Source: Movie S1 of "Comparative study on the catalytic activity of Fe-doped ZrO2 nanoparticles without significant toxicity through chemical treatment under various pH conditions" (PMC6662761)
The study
The authors prepare Fe@ZrO2 nanoparticles under acidic (pH 1.5), neutral (pH 7.0) or basic (pH 13.0) conditions, test their effects on cultured human skin (A431), lung (A549) and kidney (HEK 293T) cell lines, and compare their catalytic activities.

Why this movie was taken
It is one of two time-lapse movies used to follow how nanoparticles in the culture medium interact with living HEK 293T cells. It appears to be a single-panel, greyscale transmitted-light (bright-field) view with no fluorescent label visible; the live imaging was done on a Lionheart system. In bright-field images, the paper describes nanoparticles as black specks. An orange-yellow arrow has been added to the frames and points to one cell; its meaning is not explained. The nanoparticle variant, dose, frame interval, total duration and scale are not given for this movie, and no clock or scale bar is visible in the first and last frames.

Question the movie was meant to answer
Where are the nanoparticles relative to the cells over time, does this change, and what do the cells look like meanwhile?

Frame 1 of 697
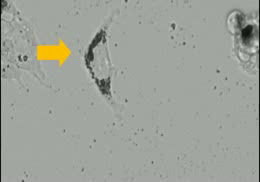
The arrowed HEK 293T cell already carries a heavy nanoparticle load at the start, so the movie does not open on an untouched cell. HEK 293T cells are adherent human kidney cells that grip the dish, crawl with actin-driven protrusions and continually internalise membrane and fluid. Single nanoparticles are too small to resolve in bright-field, so each black speck is probably an aggregate that has settled from the medium. In other cultured cells, such aggregates stick to the membrane, enter by endocytosis or macropinocytosis, and are carried along microtubules to late endosomes and lysosomes near the nucleus.

This cell is attached and spindle-shaped, with a thin process at each end. Its dark material lines one flank and fills the cytoplasm at both ends of a clear oval, probably the nucleus, which appears largely free of particles. That pattern fits vesicles packed around a nucleus that excludes them, but a single projected view cannot rule out aggregates on the cell surface.

The visible load is uneven. The part of a broadly spread neighbour that lies in view carries scattered specks, two dark-rimmed bodies and a dark clump at its edge, much less than the arrowed cell, but the rest of that cell is out of sight. A rounded, bleb-like cell or cluster holds a dense mass and may be stressed or dying. Many specks still lie on the open substrate, available for capture. The test is whether the load moves with the cell, grows or is released.

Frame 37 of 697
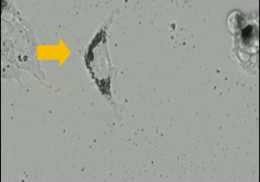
The arrowed cell shows no change: its attached spindle, the dark band along its flank and the two masses at either end of the clear oval are the same throughout, and so are its neighbours and every speck on the dish. This whole stretch is one recorded moment held on screen, and the next one is only beginning to fade in. It therefore cannot show that the load is stable, that vesicles are still, that the processes are inactive, or that the specks are stuck to the dish.

The held view does establish the starting state. The cell is gripping the dish without rounding or blebbing, the load sits on both sides of the presumed nucleus, and no specks form a trail behind either thin process. Packed endosomes or lysosomes and aggregates bound to the membrane would both look like this, so the next recorded moment has to tell whether the load travels with the cell.

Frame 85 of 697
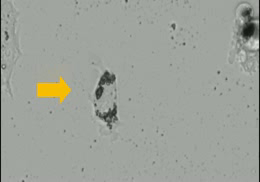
The arrowed cell has crawled along its long axis and taken its nanoparticle load with it, while most specks on the surrounding dish stayed in place. The load is therefore carried by the cell, either in vesicles or firmly bound to its membrane. The spindle has shortened, with a thin strand still reaching back to a speck behind and a pale, broad protrusion ahead, as expected when actin pushes the front and myosin retracts the rear; the path itself falls between two recorded moments. The flank band has broken into a cap, a compact oval cluster and a looser mass at the leading end, still leaving the presumed nucleus clear. That regrouping suits movable endosomes or lysosomes. A few specks along its path are gone, possibly collected, but others have also gone far from any cell, so this is weak evidence of capture.

The spread neighbour also withdrew with its specks, and the bleb-like cluster changed shape.

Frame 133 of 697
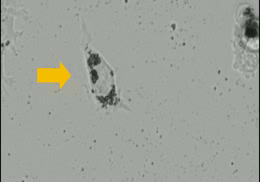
The arrowed cell has reversed. It now lies back toward the end that trailed before, so the end I called leading is now the rear, and its front was not fixed. The broad protrusion is gone, replaced by a narrow tail, while the opposite end has sent out a long, thin process about half a cell body in length. Probably actin assembly and new adhesions took over at that end while myosin pulled in the other. Such switching is common in slow, unguided crawling.

The nanoparticle load kept its layout of cap, oval cluster and looser mass around the clear nucleus, and a small clump now stands out on the opposite flank. The vacated ground shows no trail of dropped aggregates, which favours internalised or tightly bound material. The speck near the old strand is no longer distinct; it may be collected or simply hidden beneath the cell.

The spread neighbour has remodelled its edge into thin, ragged extensions, and the bleb-like cluster has rearranged its dark contents.

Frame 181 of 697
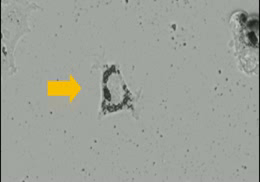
The arrowed cell has changed direction again. It has given up the long process it sent out before, leaving only faint, ragged extensions there, and its body has shifted toward the opposite, looser-mass end. That end is now a broad base with drawn-out corners and fine side projections, making the cell roughly triangular. Probably the long process failed to hold firm adhesions, while actin-driven spreading and new adhesions widened the other end. The long process was therefore exploratory, not a lasting front as I read it last time.

The nanoparticle load has rearranged with the cell: the cap is stretched into an arc, and the looser mass lines the base and climbs the opposite flank, nearly ringing the clear nucleus. Vesicles confined to perinuclear cytoplasm would be redistributed this way, though a wider outline does not prove more uptake. Again, no obvious trail is left behind.

The spread neighbour has extended a broader, smoother-edged sheet, and the bleb-like cluster has again rearranged its dark masses.

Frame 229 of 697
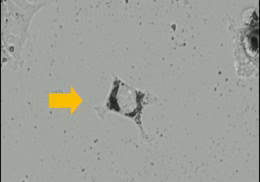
The arrowed cell has moved on past its broad base, toward the flank that bore the fine side projections, and has become multipolar. It now grips the dish with a pointed corner, a long thin process, a faint ragged sheet and, on the opposite side, a small pale fan at the end of a thin strand. The concave edges between these points suggest actomyosin tension strung between separate adhesions, with no single front in control.

The nanoparticle ring has opened into two dense bands on opposite sides of the clear nucleus, the cap and oval cluster probably having merged into one. Separate dark dots sit at the root of the long process and in the ragged sheet, consistent with vesicles moving outward or newly captured aggregates. Two specks just ahead of the old base are gone, but the cell does not now cover that ground, and other specks vanish and appear far from any cell over the same interval. Loose aggregates that drift or settle explain the loss as well as capture does.

The spread neighbour has advanced its smooth-edged sheet and now shows two round, dark-rimmed bodies. The bleb-like cluster's granular skirt has changed shape around its dense core.

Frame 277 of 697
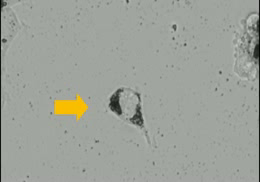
The arrowed cell has gone from multipolar to unipolar. It has pulled in the upper corner, the ragged sheet and the small fan, while keeping and slightly lengthening the process at the opposite end, which now looks like two thin parallel strands. The body has barely travelled, so this is a change of shape and grip more than a crawl. Probably adhesions at the other points released and cortical actomyosin tension drew the membrane into a smooth, convex teardrop, leaving the process as the main visible anchor.

The nanoparticle load contracted with it, into a dense crescent on one side of the clear nucleus and a clump at the root of the process, joined to a thin strip along the far flank. The dots in the ragged sheet left no obvious deposit on the dish, so they were probably drawn back with it, again favouring internalised or tightly bound material.

The spread neighbour has withdrawn to an angular edge. The bleb-like cluster now has a scalloped margin with rounded swellings, consistent with blebbing, though not proof of death.

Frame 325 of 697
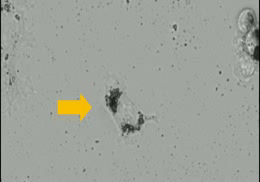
The arrowed cell has relaxed from its contracted teardrop and spread out again, so the rounding was a passing phase and not the start of detachment or death. It now lies as a flatter, elongated body with faint, ragged sheets at both ends and nearly straight sides, probably because actin-driven spreading formed new adhesions at the ends and tension pulls the membrane taut between them. The long process I called its main anchor is gone; a short, forked one carrying small dark dots projects from the flank nearby.

The nanoparticle load has split toward the two ends: the crescent is now a compact clump, and the other mass is a beaded chain reaching the short process. Separate dots stand out as the cell thins, consistent with individual loaded vesicles. The presumed nucleus stays clear but has lost its crisp outline, as expected if it flattened too. The old process left no obvious deposit.

The spread neighbour has extended a thin, ridged sheet, with dark bodies scattered behind its edge. The bleb-like cluster's smooth-rimmed upper lobe, already present at the start, has come more fully into view.

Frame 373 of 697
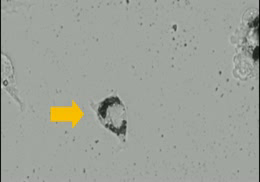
The arrowed cell has contracted again, drawing in both end sheets and the forked process, and has shifted toward the flank opposite that process. This second cycle of spreading and shortening suggests that cortical actomyosin tension and adhesion turnover are still working under the load. The cell keeps a pointed corner, a small fan and a short tail with a faint sheet, so it still grips the dish.

The nanoparticle load has closed from two end masses into a thick crescent and a beaded strip that curve around the presumed nucleus, whose outline is crisp again. The forked process left no obvious deposit, again favouring internalised or tightly bound aggregates.

The spread neighbour has probably withdrawn into a narrow, tailed body, its dark bodies leaving with it, though a different cell could have moved in. The bleb-like cluster's margin is lobed again, so its swellings keep remodelling.

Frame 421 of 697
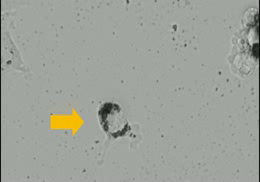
The arrowed cell has polarised again. It has drawn in the pointed corner and fan at its upper end, which is now smooth and rounded, and put out two protrusions at the other: a long, thin process with a slightly swollen tip and a broader, lobed sheet. The concave edge between them suggests actomyosin tension between two new adhesions, with actin assembly now concentrated at that end. The body has moved only slightly that way, so this is mostly a redirection of grip.

The nanoparticle load still wraps the clear presumed nucleus, as a heavy crescent and a strip. Small dark dots at the root of the lobed sheet could be vesicles moving outward or newly captured aggregates.

Two specks now lie beside the vacated corner, but others have appeared far from any cell, so settling from the medium explains them as well as release does.

The neighbour has spread into a thin, angular sheet with its dark bodies, and the bleb-like cluster bears small new round swellings.

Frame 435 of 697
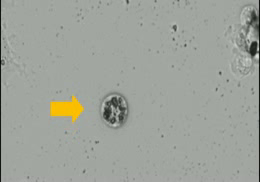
The arrowed cell has rounded up completely, drawing in both the long process and the lobed sheet so that its body shifts away from them. This goes further than the earlier contractions, which always left an anchor. The outline is smooth and slightly oval, without blebs, and a dark rim suggests a taller, near-spherical body. Cultured cells round like this on entering mitosis, when they dismantle most adhesions and stiffen the actomyosin cortex; that is my leading guess, but no chromosomes are resolved. Interphase cells can also round actively when they partly lose adhesion (PMC10165398), so stress-related or simple detachment remains possible.

The nanoparticle load has redistributed from crescent and strip into separate clumps around a small, irregular clear centre. The large clear oval is gone, either because the presumed nucleus broke down or because aggregates now overlie it. The dots at the sheet's root left no deposit, so they were probably drawn in too.

The spread neighbour has thinned or withdrawn to a faint, ragged edge, and the cluster's small swellings have given way to broader, granular lobes.

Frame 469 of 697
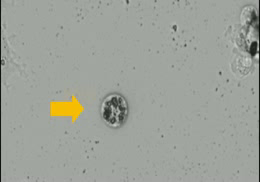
The arrowed cell stays fully rounded, with the same smooth outline and the same nanoparticle clumps around the irregular clear centre; its neighbours and the specks on the dish are also unchanged. This stretch is one held still, so it cannot show that the rounding lasts or that vesicle movement has stopped.

Mitotic rounding remains my leading guess, as no cleavage furrow, separated daughters or blebs are visible. Several clumps look dark-rimmed with paler middles. This should not be read as swollen vesicles: in companion movies from the same paper, large aggregates lying on bare dish look just the same, so the look probably belongs to the aggregate and its focus. The next change should discriminate: a furrow sharing the load between two daughters would support division, respreading as one cell would suggest another contraction cycle, and blebbing or fragmentation would point to death.

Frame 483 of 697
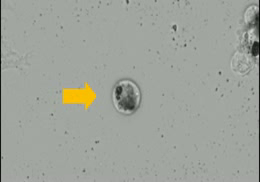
The arrowed cell is still rounded in a second distinct still, so the rounding has lasted beyond one recorded moment, but the cell has neither divided nor respread. It has moved by roughly its own radius without a visible protrusion, so it was probably loosely held and drifted or rolled, though it could have respread and rounded again unseen. Its outline remains smooth, without furrow or blebs, leaving mitotic rounding possible but no better supported; stress-related detachment also remains open.

The nanoparticle clumps have regrouped into a compact cluster on one flank and a broad, blurred mass toward one end, with a paler region between. Vesicles may have moved and gathered, but a rolling cell would also present its load from another side, with part out of focus. The vacated ground shows no obvious deposit, again favouring retention.

The spread neighbour has extended a ragged, branched edge, and one lobe of the bleb-like cluster has become rounder and more sharply rimmed.

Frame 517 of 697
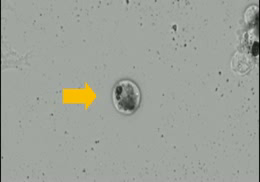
The arrowed cell shows no visible change: it remains a smooth, slightly oval, rounded cell with its nanoparticle load in the same compact flank cluster and broad mass toward one end. The spread neighbour, the bleb-like cluster and the specks on the dish are equally fixed, so this is the same recorded moment held on screen. It adds no evidence that the rounding lasts or that vesicle traffic has stopped.

The bright, continuous margin without blebs or fragments suggests a cell whose surface is still intact, but bright-field cannot test membrane integrity. Its oval outline, slightly longer along one axis, should not be read as early anaphase elongation, because there is no furrow and no chromosomes are resolved. Mitotic rounding, strong contraction and stress-related detachment all remain open until the cell divides, respreads or breaks up.

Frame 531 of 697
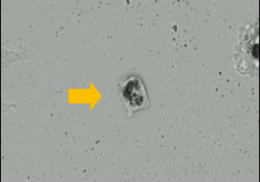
The arrowed cell has come out of its rounded state as one cell. It has flattened into an angular body with a nearly straight side, a squared corner and a short, blunt process at its lower end, so it is gripping the dish again, probably through new adhesions and renewed actin assembly. No furrow or second daughter is visible, which makes mitosis less likely than I first guessed. In companion movies from the same paper, loaded cells that rounded for division appear as two attached daughters by the next recorded moment, so a division would probably have been seen. A prolonged contraction or temporary loss of adhesion fits better, and in HeLa cells partial loss of adhesion is enough to make interphase cells round up (PMC10165398), though a failed division cannot be excluded. Recovery also argues against the rounding having been terminal.

The nanoparticle load stayed with the cell and has regrouped into a dense flank mass and a cluster of distinct, dark-rimmed bodies, with a pale gap between them. These could be loaded endosomes or lysosomes, now clearer in a thinner cell. The vacated ground carries no obvious deposit.

The spread neighbour's branched edge still reaches into view, slightly reshaped, with a second small tip farther along. The bleb-like cluster has lost its smooth upper lobe from view and become more granular.

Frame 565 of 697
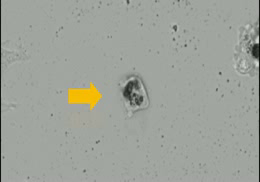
The arrowed cell shows no real change: it keeps its angular, re-attached shape, its blunt lower process and both nanoparticle masses, while both neighbours and the specks on the dish are equally fixed. This is one recorded moment held on screen, so it cannot show whether the new grip is stable or whether vesicle traffic has paused. The faint shading just below the cell comes from the next still beginning to fade in, so it is not a new protrusion or released material.

The held view does let the load be read more carefully. Several bodies in the lower cluster are dark-rimmed with paler middles, as they seemed in the rounded cell, so height alone does not produce this look. Aggregates lying on bare dish in companion movies from the same paper have it too, so it does not argue for enlarged endosomes or lysosomes. No clear oval nucleus has reappeared, probably because the load overlies it.

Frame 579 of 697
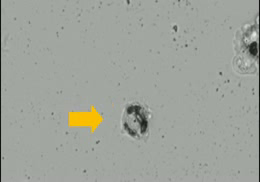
The arrowed cell has moved most of its own length toward the side that carried the blunt process, and has traded its angular shape for a compact oval. That process may have been a new leading grip that pulled the body forward, but the path falls between stills, so a partly detached cell could also have drifted. Its edge is now slightly uneven, with small bumps and one bright knob on the flank, perhaps short protrusions or blebs. The two overlapping bodies seen during the change are a cross-fade, not a division.

The nanoparticle load came along and has opened into a broken ring around a clear oval, with one small dot over it. This is probably the nucleus again, which supports the idea that aggregates had been hiding it. The vacated ground shows no obvious deposit, again favouring retention.

The spread neighbour has almost entirely withdrawn from view. The bleb-like cluster has regained a broad, smooth-rimmed lobe.

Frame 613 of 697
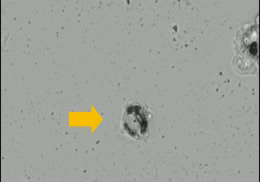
The arrowed cell shows no visible change: its compact oval outline, bumpy edge and broken nanoparticle ring are the same throughout, as are the bleb-like cluster and the specks on the dish. This is one recorded moment held on screen, so it cannot show that the cell has stopped crawling, that its vesicles are still, or whether the bright knob on its flank is a bleb, which would normally swell and retract, or a more lasting protrusion.

The held view does allow one refinement. The small dot within the clear oval is more than half darker than the background, as strong as nanoparticle material elsewhere in the cell. Nucleoli in companion movies from the same paper are only faint shadows, so the dot is probably an aggregate above or below the presumed nucleus; this projected view gives no evidence of entry into it. The heavy load remains outside the oval, consistent with perinuclear endosomes or lysosomes, though aggregates on the membrane cannot be excluded.

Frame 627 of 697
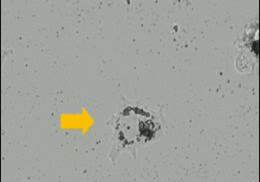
The arrowed cell has spread out again, so its compact oval was another reversible contraction. It now lies flat with thin, pointed sheets reaching out on nearly all sides, the longest two from its lower edge, and its bright rim and flank knob are gone. Probably actin-driven protrusion and new adhesions formed all round, with no side yet dominating as a front.

Flattening has spread the nanoparticle load into a wide ring of separate beads around a larger clear oval, plus one dense cluster containing dark-rimmed loops with pale middles. Now that little is out of focus or overlapping, the load's summed darkness is back within about a tenth of its value just before the cell rounded, so no large share was lost while it was round; a division that shared out the load would have left roughly half. The single dot stayed within the oval as the cell shifted, as an aggregate carried above or below the nucleus would.

The spread neighbour shows a faint, ragged edge again. The bleb-like cluster has shifted partly out of view, its smooth lobe now smaller and granular.

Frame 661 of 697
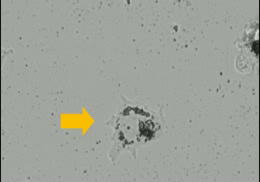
The arrowed cell shows no visible change. Its thin, pointed sheets, nanoparticle ring and dense looped cluster stay fixed, as do the neighbours and the specks on the dish, so this is one recorded moment held on screen. It cannot show whether the new spread is stable or whether vesicles have stopped moving.

The held view shows that the load is confined to the central cytoplasm around the clear oval, while the outer sheets are almost free of specks. Endosomes or lysosomes gathered near the nucleus would give this pattern, and aggregates stuck at random over the membrane would not. In other crawling cells, however, rearward actin flow also sweeps surface-bound particles inward, so the pattern favours uptake without proving it.

The dot within the oval is as dark as the smaller beads of the ring, which supports an aggregate above or below the nucleus.

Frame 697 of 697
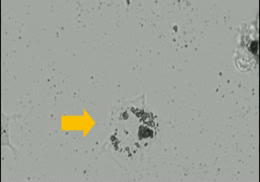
The arrowed cell flattens further while staying in place, replacing its lower pointed sheets with fainter, broader ones and raising a thin triangular sheet at its upper edge. Actin-driven protrusion is probably still testing new grips, with no dominant front.

Thinning spreads the nanoparticle ring wider: its upper arc has broken into a separate round body and a beaded chain beside a compact dense clump. This suits separate loaded endosomes or lysosomes around the nucleus, though the pale middles of some beads are also seen in aggregates on bare dish. The dot within the clear oval has become a larger and a smaller spot joined together, as an aggregate above or below the nucleus might. The summed darkness of the load is nearly the same as in the last recorded moment, so spreading, not fresh uptake, explains the wider ring.

A few new specks lie on the dish between this cell and its neighbour, but new specks also appear elsewhere, so settling or drift explains them as well as release. The bleb-like cluster has come further into view with a round, granular lobe, and a thin-edged cell, perhaps the spread neighbour, reappears farther down.

The movie ends with the arrowed cell attached and still remodelling, its load retained around the nucleus without obvious release or visible division. Bright-field cannot prove internalisation, and summed darkness is only a rough gauge of load.

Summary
HEK 293T cells crawl by coupling actin-driven protrusion to adhesion turnover and actomyosin contraction. In other cells, endocytosed particles gather in perinuclear endosomes or lysosomes. The arrowed cell is already loaded at frame 1, as a spindle with dark aggregates flanking a clear oval, probably the nucleus. Through frame 229 it crawls, changes direction and becomes multipolar, carrying its load along. It then alternates between contraction (277, 373) and spreading (325), and extends new processes at 421. By 435 it has rounded completely, and it is still round in the distinct still at 483. It re-attaches as one cell at 531, contracts to an oval at 579, and flattens from 627 to 697, when the load forms a wide ring of beads and a dense clump around the clear oval. No division or terminal breakdown is visible. The movie consists of 15 recorded moments, each held and then cross-faded, and the real interval is unknown, so rates cannot be given.

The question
Partly answered. Nanoparticle aggregates lie both on the dish and with cells. The arrowed cell's load travels with it, mostly around the clear oval, and rearranges from flank bands (frames 1, 229) to clumps (435) and a beaded ring (627, 697). Its summed darkness, a rough gauge of load, stays within about a tenth from frame 1 to 421 and returns close to that level at 627 and 697; it is lower while the cell is round, when aggregates overlap and lie out of focus. So most or all of the load was taken up or bound before the movie, with no large gain or loss afterwards. No trail is left behind, and specks that come and go near the cell also do so far from it. Bright-field cannot separate internalised from firmly bound material or place the dots over the oval in depth. The arrowed cell stays motile, rounds and recovers, while the bleb-like cluster may be stressed. Without an untreated control, neither behaviour can be attributed to nanoparticles.

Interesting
First, the arrowed cell rounds fully and then respreads without visible division (435–627). In companion movies, loaded cells that round become two within about one recorded moment and share the load, yet this cell stays single and keeps nearly all of its load. Temporary adhesion loss, which makes interphase HeLa cells round (PMC10165398), prolonged contraction or failed mitosis could explain it. I am confident of the recovery, but not of its cause. Imaging labelled histone and paxillin in treated and untreated cells would separate these.

Second, the load changes from nearly continuous dark bands to separate bodies (435–697) without a clear change in its total darkness, so unpacking of existing material as the cell flattens is the simplest reading. Many bodies are dark-rimmed with pale middles, but aggregates on bare dish in companion movies look the same, so this does not show swollen vesicles. They could lie in endosomes or lysosomes, or in pockets still open to the surface, as in macrophages given agglomerated particles (PMC3843813). Live LAMP1 and pH-sensor imaging, followed by electron microscopy of the same cell, would test this.

Third, load and capture differ between cells. The visible part of the spread neighbour carries far less than the arrowed cell, though much of it is out of view. In a companion movie, a loaded cell crosses densely speckled dish and leaves the ground behind it largely cleared; the arrowed cell here clears nothing obvious. Local exposure, particle type or earlier history could explain it; elsewhere, cell-to-cell differences in dose come mainly from how many vesicles each cell loads (PMC6538724). Tracking uptake from dosing, with an endocytosis tracer and viability dyes, would test cause and consequence.

